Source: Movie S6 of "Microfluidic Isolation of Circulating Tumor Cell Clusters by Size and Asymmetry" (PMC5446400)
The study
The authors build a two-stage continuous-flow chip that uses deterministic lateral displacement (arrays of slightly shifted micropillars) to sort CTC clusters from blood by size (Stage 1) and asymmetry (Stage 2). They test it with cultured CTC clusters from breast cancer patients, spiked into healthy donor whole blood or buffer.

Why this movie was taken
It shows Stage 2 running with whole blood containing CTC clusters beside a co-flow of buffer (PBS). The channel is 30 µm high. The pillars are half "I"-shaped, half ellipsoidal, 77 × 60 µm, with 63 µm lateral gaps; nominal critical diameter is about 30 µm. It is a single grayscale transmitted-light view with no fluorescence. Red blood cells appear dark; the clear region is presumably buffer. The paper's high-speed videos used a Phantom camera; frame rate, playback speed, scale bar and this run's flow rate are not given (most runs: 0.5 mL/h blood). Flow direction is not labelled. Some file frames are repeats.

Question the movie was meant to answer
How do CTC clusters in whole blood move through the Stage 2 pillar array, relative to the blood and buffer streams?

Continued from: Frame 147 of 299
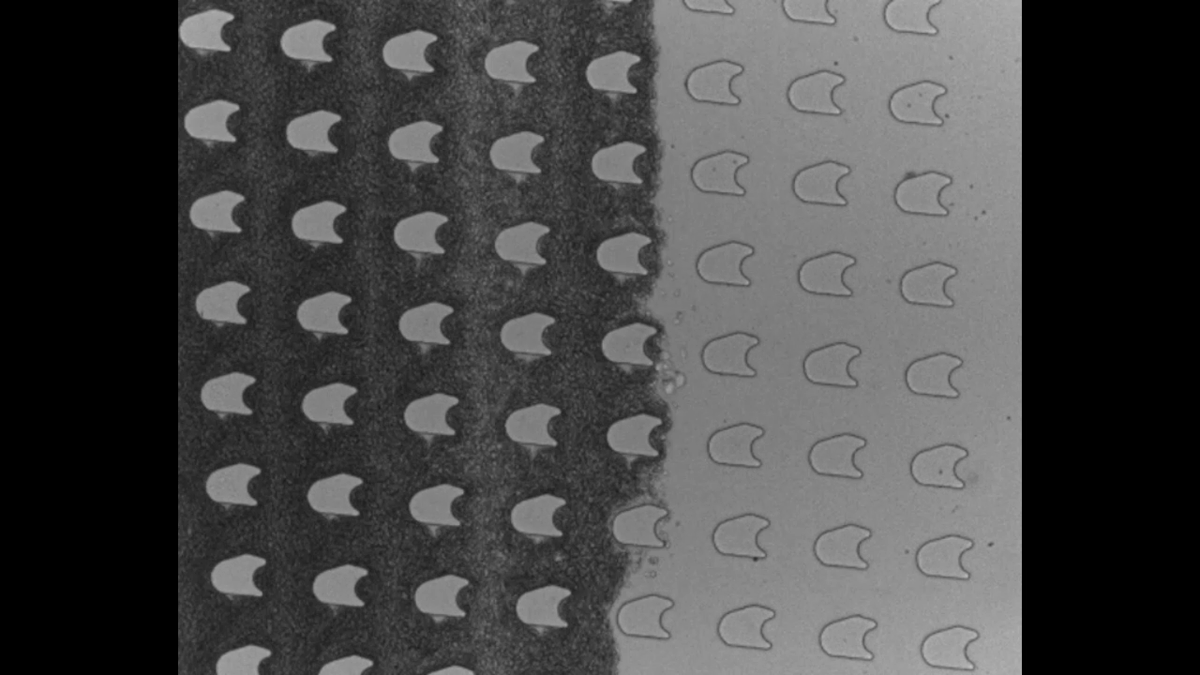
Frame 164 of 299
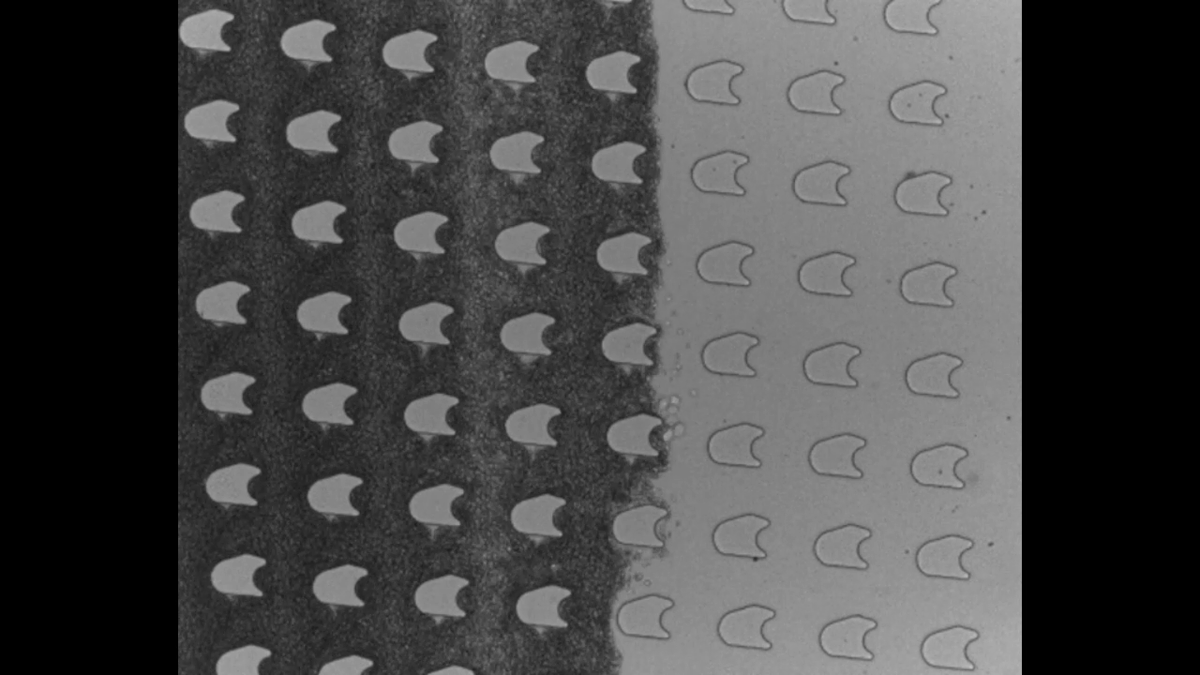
The tumor cell cluster has entered the gap beside the fifth pillar. It traveled about 60–65 µm downstream, judged against the pillars, with little net sideways change. Its leading cells have passed the upstream tip and lie beside the buffer-facing groove, while the trailing cells are still upstream of that tip. The cluster therefore keeps its place just on the buffer side of the pillar, but this pass adds no clear new bump.

The cells changed arrangement as they went in. The slanted file became two small groups, one behind the other, stretched over roughly 65 µm with only a thin or unclear link between them. Faster flow in the narrow gap probably pulls the leading cells ahead and tests their adhesions. Rotation could also look like this, so I can't say the cluster has broken; whether the groups draw together again beyond the pillar will help tell.

The dent upstream of the fourth pillar is refilling with red cells, as expected for a passing disturbance. The red-cell margin still steps back around the sixth pillar just downstream, so the separation test comes next.

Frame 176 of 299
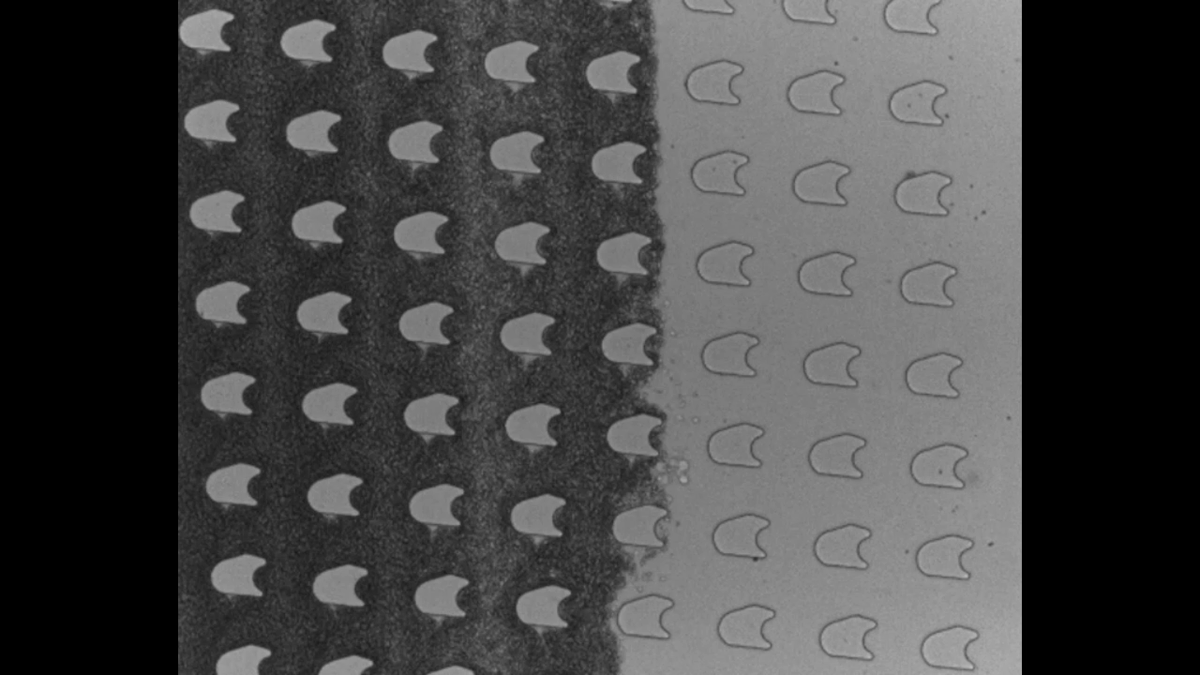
The tumor cell cluster has held together through the fifth gap and is now crossing toward the sixth pillar. It advanced about 75 µm, judged against the pillars, with almost no net sideways shift. The two groups of cells that followed one another into the gap bunched up beside the groove, then emerged lying roughly side by side across the flow. This weakens the breakup reading: adhesion probably kept a link between them while shear turned or rearranged the cluster, although the link itself is too faint to resolve.

The red-cell margin has dented inward upstream of the fifth pillar, again following the cluster's passage and supporting partial blockage of the gap. Ahead of the cluster the opposite has happened: red cells have crowded over more of the sixth pillar's upstream face, perhaps because the same disturbance shifts flow there. Several small round particles trail in buffer. At roughly 8–11 µm they are clearly smaller than the cluster's 14–18 µm cells, so blood cells are more likely than shed tumor cells.

The cluster's blood-facing cells line up with the sixth pillar's buffer-facing tip, and the others lie farther out. The blood still steps back behind that pillar, so staying on its buffer side would separate the cluster from the bulk blood.

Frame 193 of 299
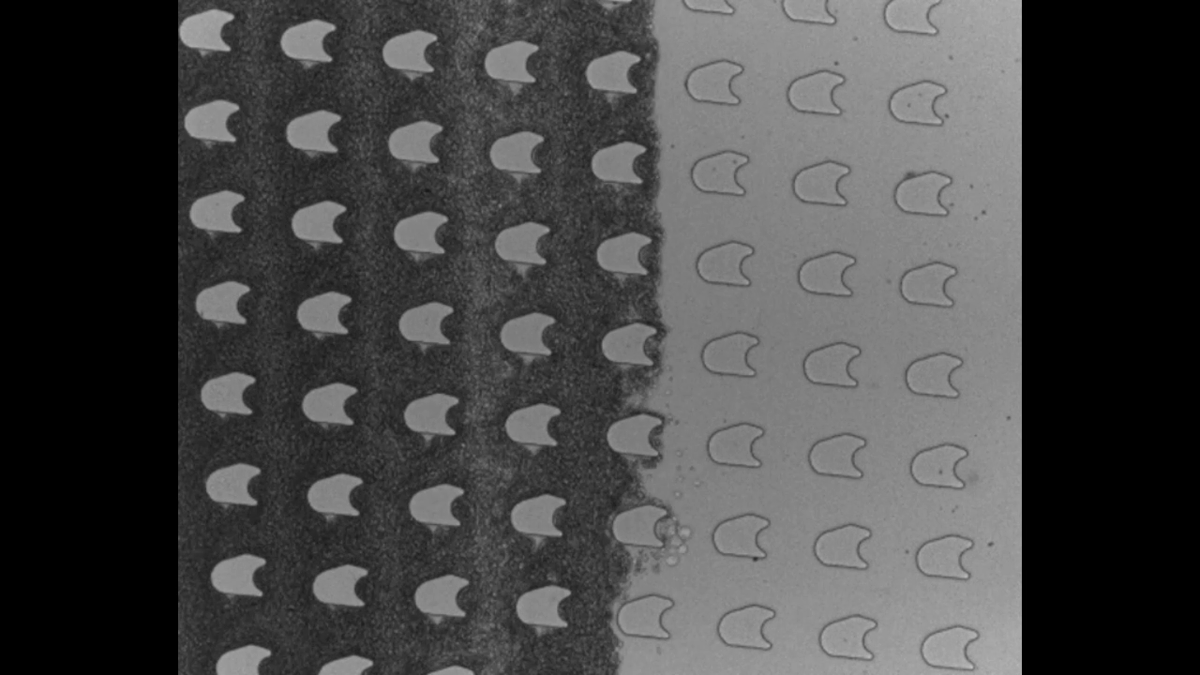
The tumor cell cluster has taken the buffer side of the sixth pillar while most red cells pass on its other side, the first visible parting of cluster and bulk blood. It traveled most of a row spacing to the pillar's groove and gained only about as much toward the buffer as the rows slant, as expected for a particle bumped along the pillar line. A few red cells still follow the pillar's tip and groove, so separation is not complete.

The cells stretched along the flow as they rounded the tip, then bunched beside the groove. Faster flow in the gap probably drew them out and slower flow let them close up, with adhesion keeping at least four or five rounded cells together. Rotation may contribute.

The red-cell margin has dented just upstream of this pillar too, further supporting partial blockage of the gap. Small particles still trail in the buffer, their origin unclear. Staying outside the seventh pillar, already bordered by buffer, would confirm the separation.

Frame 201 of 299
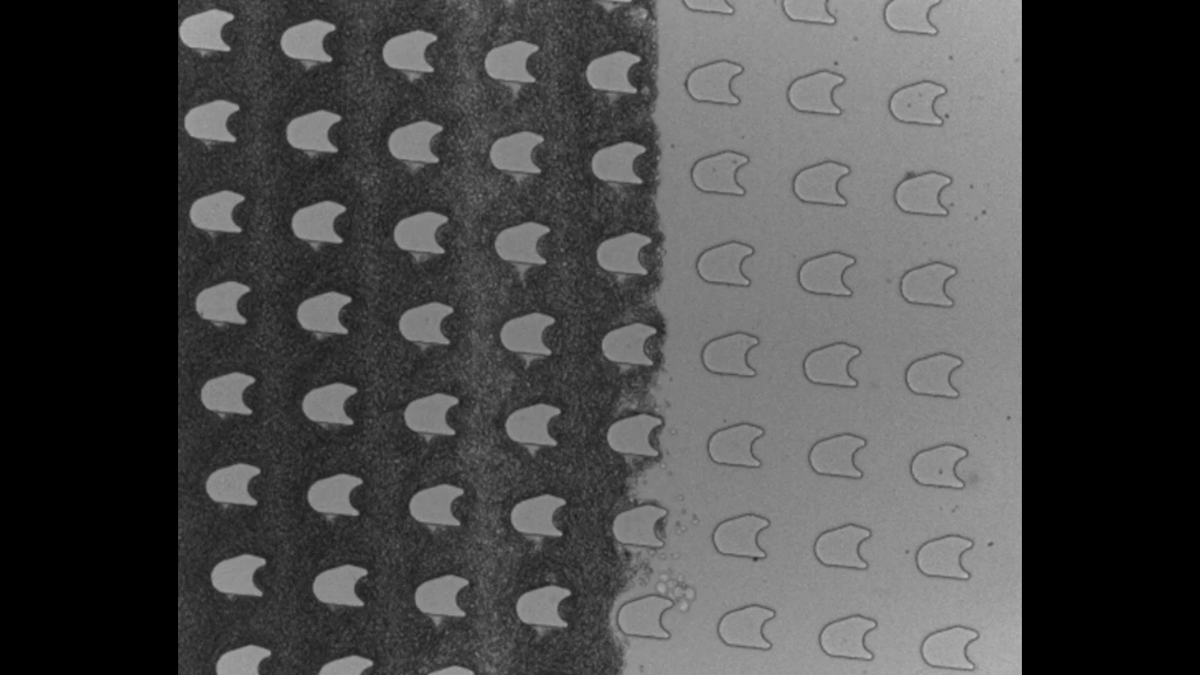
The tumor cell cluster has carried its sixth-pillar position across to the seventh pillar, but has not yet passed it. It moved about 75 µm downstream, judged against the pillars, with almost no sideways gain, again fitting transport by local flow between rows. Its cells bunched into a compact rosette of about five or six, consistent with adhesion holding while slower flow beyond the gap lets them close up.

The rosette now straddles the seventh pillar's buffer-facing tip: its leading cells lie on the buffer side, while trailing cells still sit above the pillar's upstream face. This is where contact should push the whole cluster outward if adhesion makes it act as one large particle.

Bulk red cells keep to the pillar's other side, though scattered cells cloud the buffer behind the sixth pillar. A pale, lumpy patch has also appeared at the blood margin at the upstream edge, possibly a second cluster.

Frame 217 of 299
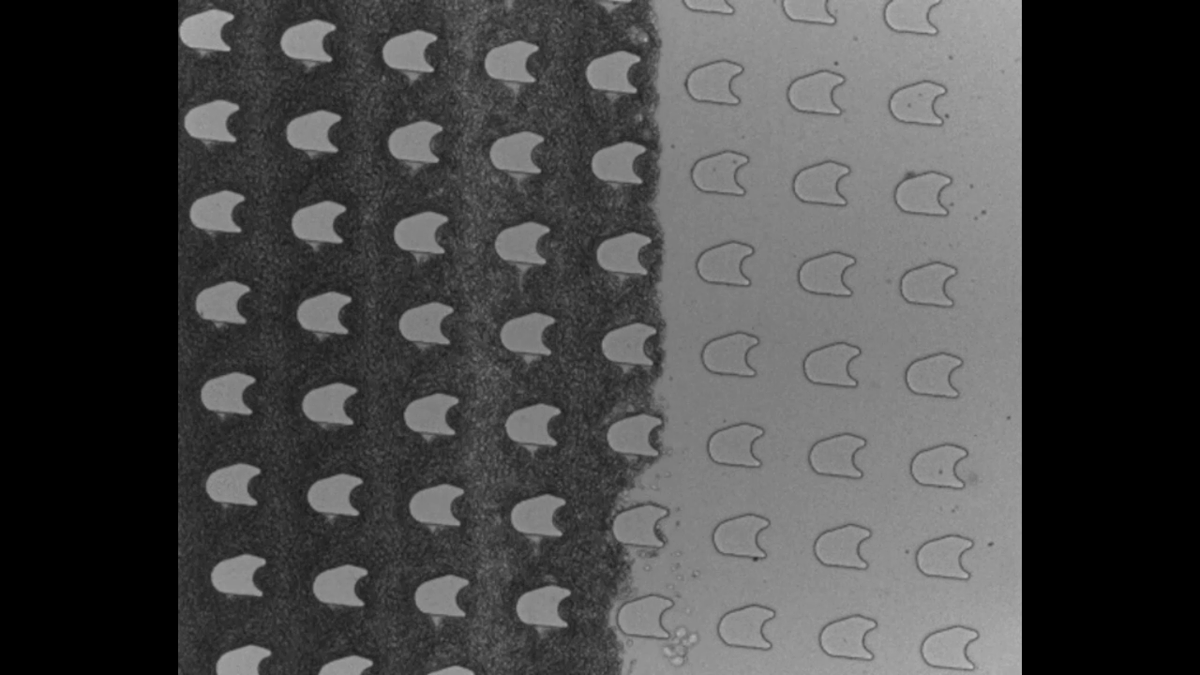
The tumor cell cluster has rounded the seventh pillar entirely on its buffer side and is leaving its downstream end, while the bulk red cells still pass on the opposite side. Having held this position past two pillars, it is now clearly separated from the main blood stream, as expected for bumping along the pillar line. It gained only roughly 5–10 µm sideways while traveling about 70 µm downstream, judged against the pillars.

The trailing cells that sat above the pillar's upstream face were not left behind. The rosette drew into a narrow file beside the groove, then bunched again on exit with about five or six cells in contact. Adhesion probably let the pillar's push on some cells carry the rest.

Fewer red cells now occupy the sixth pillar's groove, although stray cells persist in the buffer. The possible second cluster has advanced downstream at the blood margin near the first pillar, which strengthens its identification, but it remains among red cells.

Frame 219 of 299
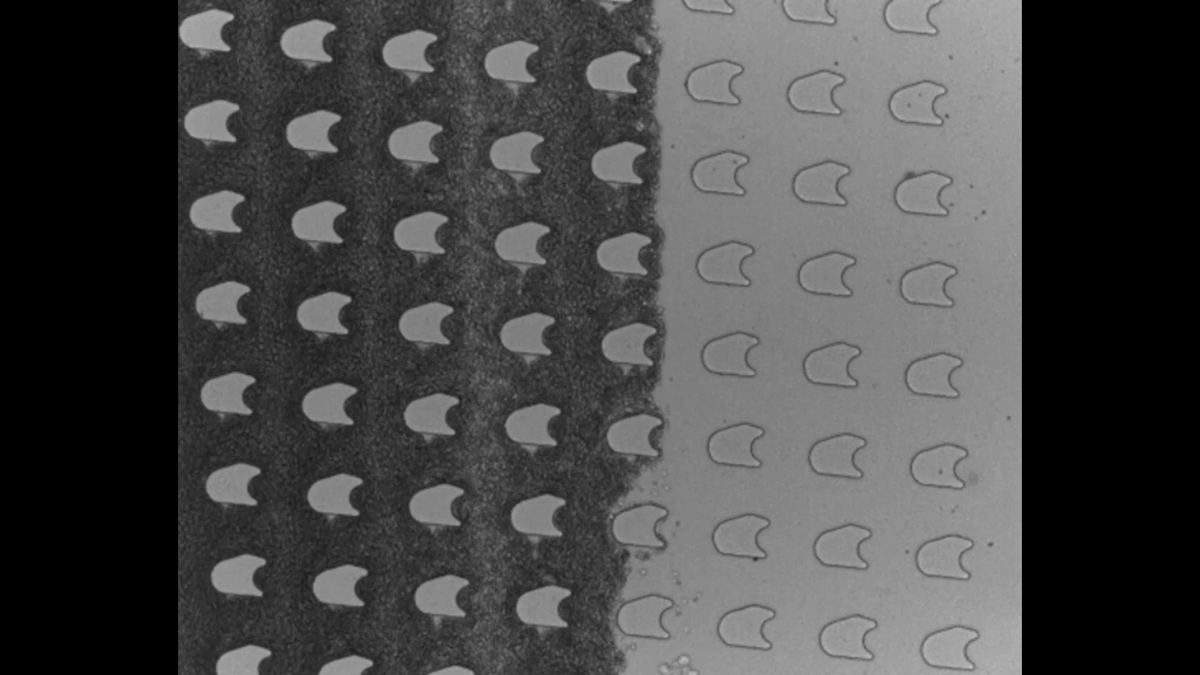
The tumor cell cluster is leaving the imaged part of Stage 2 on the buffer side of the seventh pillar, with the bulk red cells still on the pillar's other side. It moved roughly 30–40 µm downstream, judged against the pillars, with almost no sideways change. This fits local flow carrying it through the space beyond the pillar, where nothing restricts its path. The rounded cells still in view remain bunched, so adhesion probably held through all seven gaps, although the edge of the view now cuts off part of the cluster.

Small round particles behind it in the buffer moved downstream by about 25–30 µm. They are free in the flow, but being in buffer does not show they were bumped or shed by the cluster. Only a thin fringe of red cells still lines the sixth pillar, with a small clump in its wake, so some carryover continues.

The possible second cluster has edged downstream to just upstream of the first pillar's tip, stretching slightly toward the gap. It is still inside the blood margin, and its sorting remains untested. A smaller pale object travels ahead of it, just upstream of the second pillar.

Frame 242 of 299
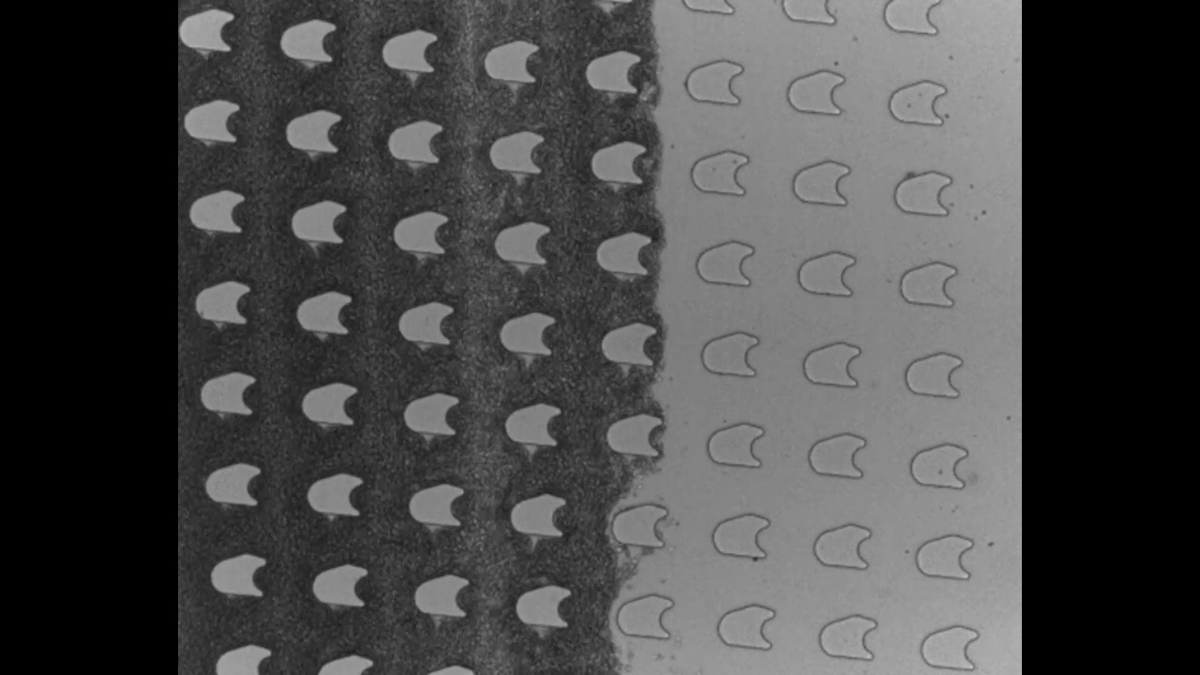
The first tumor cell cluster has left the imaged part of Stage 2 on the buffer side, and the bulk red cells have not followed it. The blood margin still steps back around the sixth pillar after its exit, so the parting reflects a cluster taking a different path from an established blood stream, not blood briefly pushed aside. Some small round particles, well below the critical diameter, followed it past the seventh pillar's buffer side in nearly the same lane. Objects already out in the buffer can therefore take this side without being bumped, so the cluster's earlier move out through the blood margin matters as evidence too. A thin fringe of red cells still lines the sixth pillar, so minor carryover outlasts the cluster.

The possible second cluster has rounded the first pillar on its buffer side and is leaving that pillar's downstream tip, about 70 µm farther on judged against the pillars. It gained roughly 5–10 µm toward the buffer, close to the slant between rows, so bumping is possible but local flow could explain it too. Its pale lumps drew out along the flow at the upstream tip and stayed together, though red cells obscure their number. The smaller pale object ahead of it now lies in the second pillar's groove; it could be a separate cell or a small cell group, where recessed flow is probably slower.

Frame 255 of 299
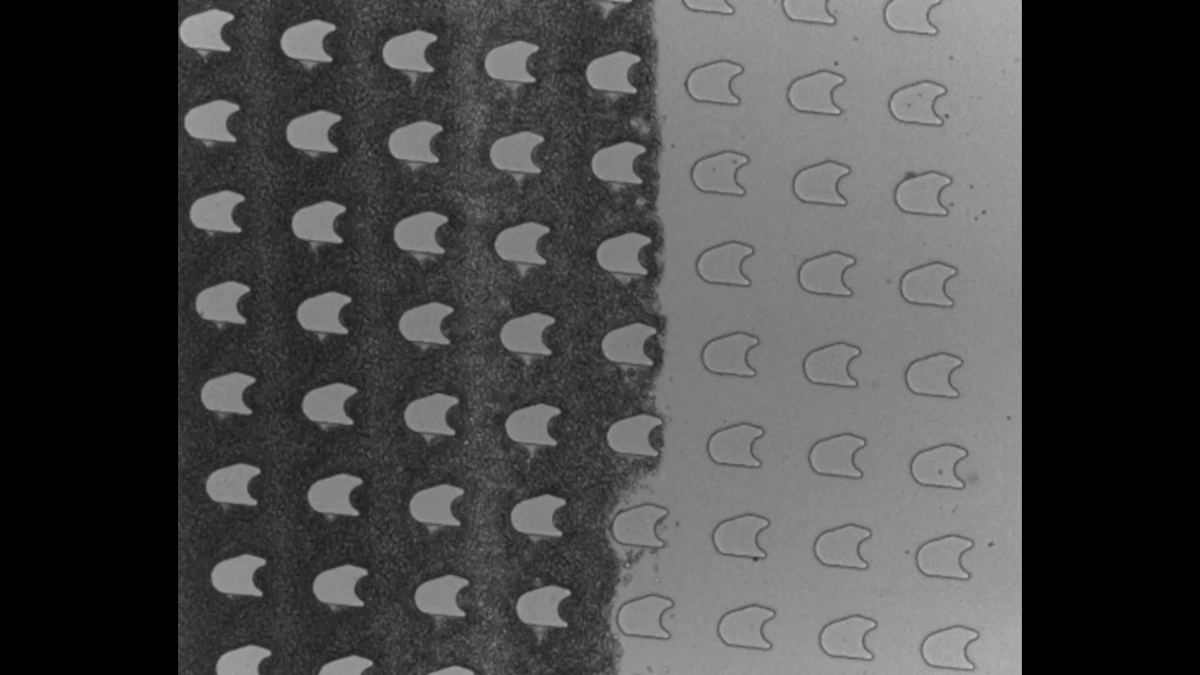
The possible second tumor cell cluster is riding the local flow between rows rather than being bumped. It advanced about 40 µm, judged against the pillars, and slid back toward the blood by roughly 10 µm, cancelling the sideways gain I noted before. Fluid closing in behind the first pillar probably carried it inward, as happened to the first cluster beyond the fourth pillar.

Its pale lumps now form a compact group about 30 µm across, probably a few cells, just upstream of the second pillar's buffer-facing tip. That is close to the critical diameter, so it may be pushed outward here or follow the red cells to the blood side.

The smaller pale object left the second pillar's groove and advanced slightly farther than the group behind it. The two are therefore not moving as one body, and the groove did not trap it. The bulk blood still steps back around the sixth pillar, with minor carryover.

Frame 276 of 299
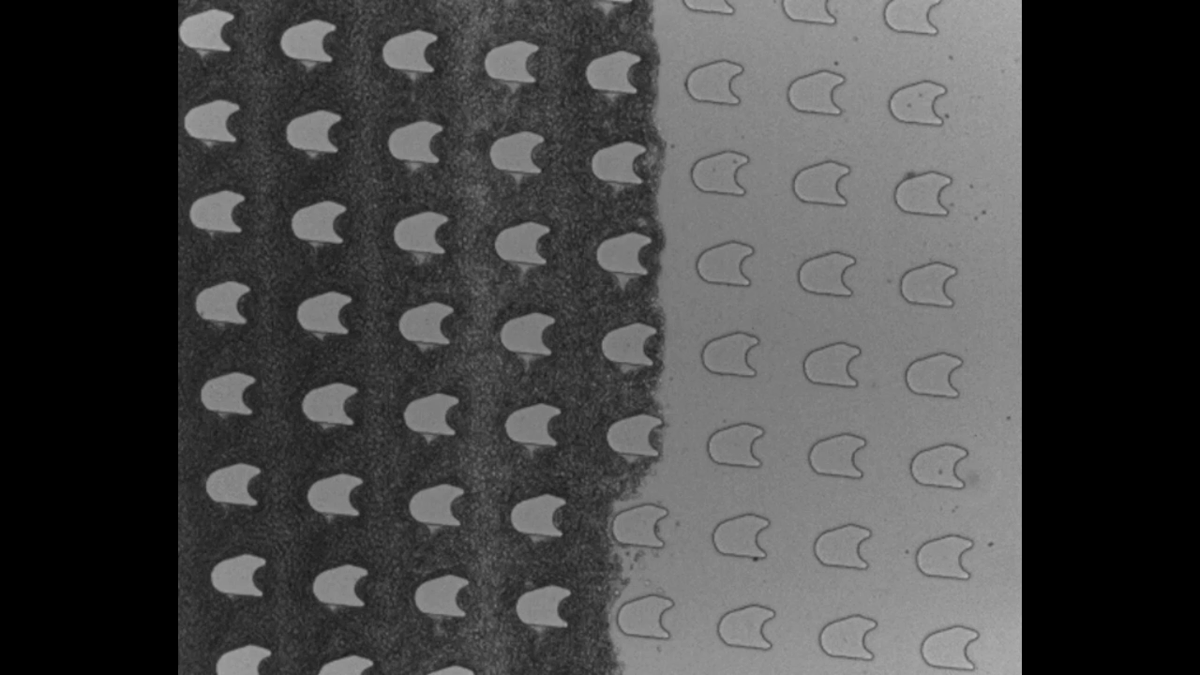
The second probable tumor cell cluster is taking the buffer side of the second pillar, settling the choice it faced just upstream of the tip. It advanced roughly 40 µm, judged against the pillars, and moved about 20 µm toward the buffer, more than regaining its earlier slip. The shift developed as the cluster rounded the tip into the gap, which fits a push by the pillar, although fluid curving around the tip could contribute.

Its pale lumps stretched along the flow at the tip and remain together beside the groove, so adhesion probably holds. Red cells still partly hide them and also occupy this side of the pillar, so this pass does not yet separate cluster from blood.

The smaller pale object ahead advanced only about 25–30 µm, with little sideways gain, and now sits just upstream of the third pillar's tip. The bulk red cells still step back around the sixth pillar.

